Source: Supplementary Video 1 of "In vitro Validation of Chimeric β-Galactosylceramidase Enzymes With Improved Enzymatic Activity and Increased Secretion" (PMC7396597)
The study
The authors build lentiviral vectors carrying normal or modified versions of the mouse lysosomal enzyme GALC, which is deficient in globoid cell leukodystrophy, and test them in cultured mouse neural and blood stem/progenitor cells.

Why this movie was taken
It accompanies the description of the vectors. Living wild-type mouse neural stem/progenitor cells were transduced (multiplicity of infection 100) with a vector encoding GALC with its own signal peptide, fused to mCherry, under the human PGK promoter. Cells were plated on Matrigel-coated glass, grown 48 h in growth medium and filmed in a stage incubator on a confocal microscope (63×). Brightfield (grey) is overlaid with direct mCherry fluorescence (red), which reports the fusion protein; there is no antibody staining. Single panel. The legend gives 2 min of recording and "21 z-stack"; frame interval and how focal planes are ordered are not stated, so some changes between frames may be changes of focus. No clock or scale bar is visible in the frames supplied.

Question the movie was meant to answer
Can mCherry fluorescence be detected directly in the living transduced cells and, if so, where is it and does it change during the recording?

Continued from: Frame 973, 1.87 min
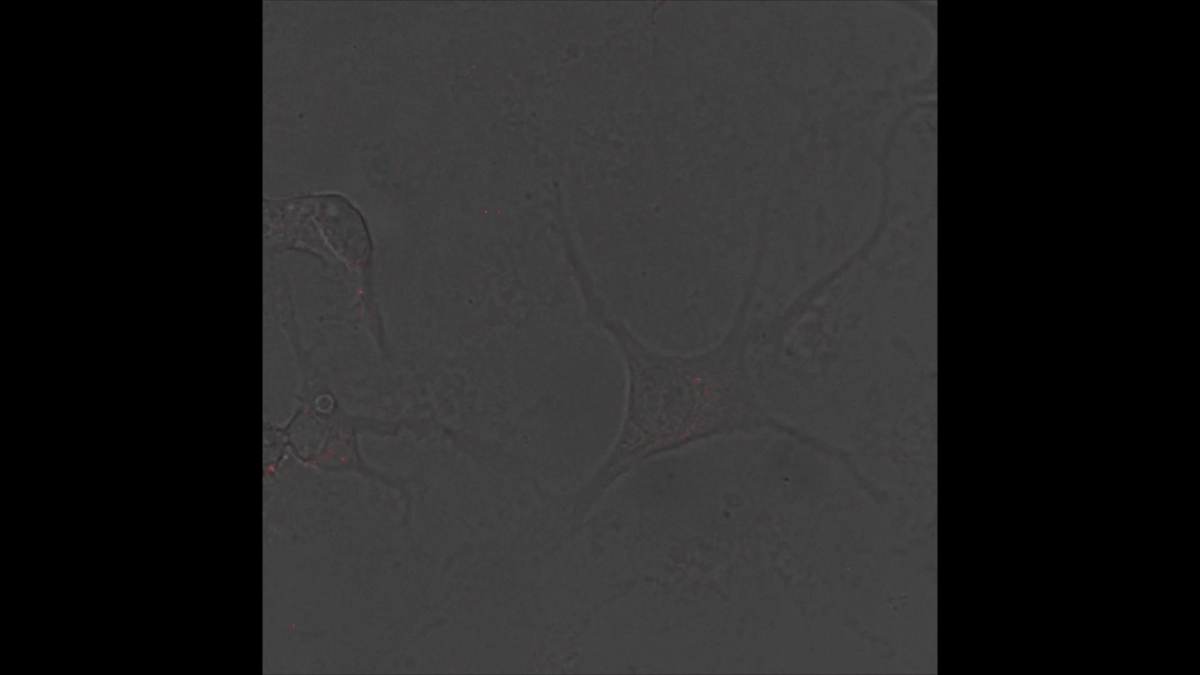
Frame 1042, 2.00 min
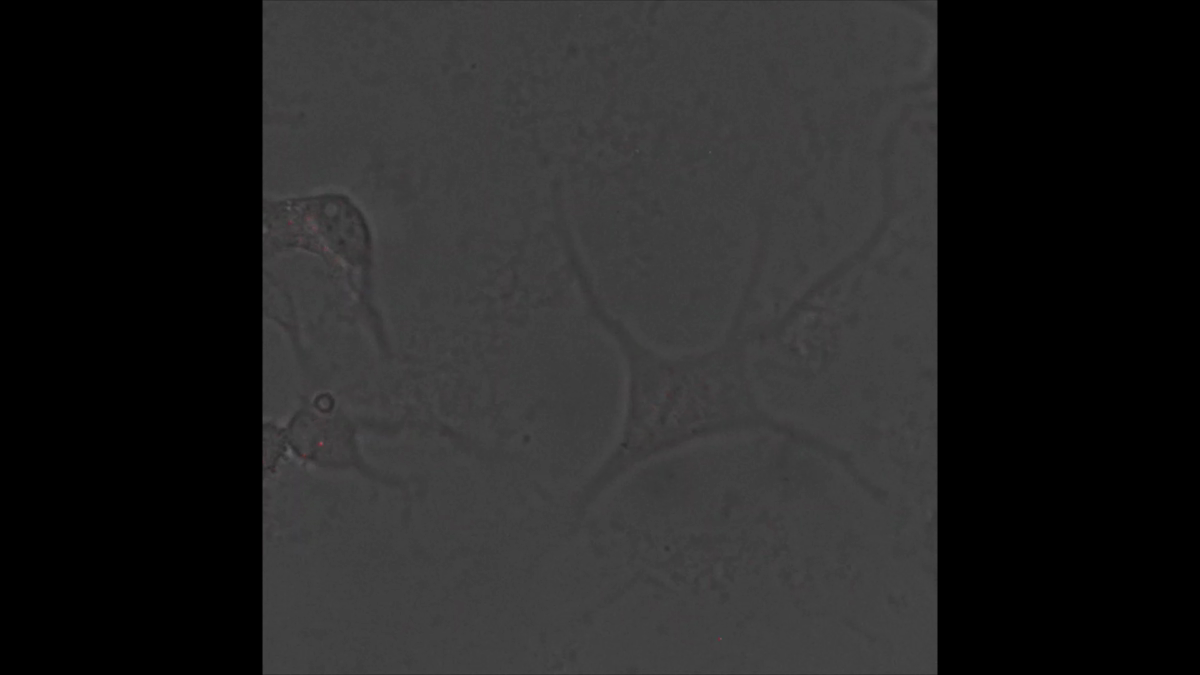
The cells still keep a high, perinuclear pool of GALC fusion at the two-minute mark, and the neighbours reveal how it is layered. In the lower neighbour, scattered mCherry puncta give way to one compact bright spot at the edge of its probable nucleus. As that spot fades, a second brightens a short distance away. Both are visible together at one step, so these are separate compartments at different heights, not one vesicle moving. In the taller upper neighbour, signal passes from the base of the process to several puncta beside the nucleus, while the central cell fades almost completely.

The fusion is therefore detectable directly in living cells, mostly as vesicle-like puncta in bodies and processes. Its broad distribution lasts through five focal passes, although vesicles along the central cell's branches have moved between them and one was caught leaving the body. Endolysosomes are the likeliest site, but only a lysosomal marker could confirm this. Repeated imaging of one plane would give transport rates; secretion and enzyme activity remain untested.

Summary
The vector drives these neural stem/progenitor cells to make GALC-mCherry. From other work, GALC enters the ER through its signal peptide, is glycosylated and is carried by mannose-6-phosphate receptors to lysosomes, directly or after secretion and re-uptake (PMC4949656). Here the fusion appears mostly as vesicle-like puncta. In the central cell, it starts weak and grainy (0.00 min), then resolves into puncta in the body and along the processes (0.04 min). As focus climbs, the peripheral puncta fade and a small arc remains beside the probable nucleus (0.23 min), with signal also in the left-hand neighbours. The movie is five such climbs of 21 planes, restarting at 0.40, 0.81, 1.21 and 1.61 min. Most of the rise and fall is therefore depth, not synthesis, secretion or breakdown. Beneath it, the cell moves its vesicles: one leaves the body into the upper-left process (about 0.5-0.6 min), beads appear along the lower-left process by 0.92 min, and a compartment in the lower-right process creeps toward the body. Puncta beside the nucleus and at the side of the body largely stay put. Cell outlines hold throughout.

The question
The movie answers yes on detection: living cells contain directly visible mCherry, in puncta in the bodies and processes (0.04 and 0.92 min) and beside the probable nucleus (0.23, 0.66 and 1.04 min). No untransduced control is shown, so some signal could be autofluorescence. Endolysosomes are the likeliest site, but secretory carriers and Golgi remain possible without markers. It also changes, modestly. The broad pattern recurs in all five passes, yet puncta in the branches differ from pass to pass without stage drift, and at least one vesicle travels about half a nuclear width in some 7 s if playback is real time. Changing focus hides most runs, so speeds and the moving fraction are unknown. Total signal falls by only about 5% from the first pass to the last, so bleaching is slight.

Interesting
First, transport seems to run both ways. A vesicle moves out into the upper-left process while a fainter one seems to come in; in the lower-right process, the outer compartment moves inward and an inner bead outward. I am confident of the outward run and the changed positions, less so of the fainter inward run. Fast imaging of one plane with a lysosomal marker, before and after nocodazole, would test microtubule transport.

Second, the cell seems to keep a tethered set of puncta around the body and nucleus, where several sites persist through all five passes, and a mobile set in the branches. The upper-left process gains about half as much signal again without a rise in the total, so it probably receives vesicles from the body. The perinuclear pool also sits higher than most branch puncta. The recurrence is firm, the organelles a guess. Calibrated z-stacks with LAMP1, Golgi and pH markers would separate them.

Third, a granular structure beside the lower neighbour holds an unusually bright compact spot, at the same site in every pass (clearest at 0.23 and 1.04 min). It could be a loaded lysosome, a blebbing cell or debris that has gathered fusion, or autofluorescence. My confidence is low. Spectral imaging of untransduced cells and a viability dye would help, and co-culture with unlabelled cells, with and without mannose-6-phosphate, would test uptake.

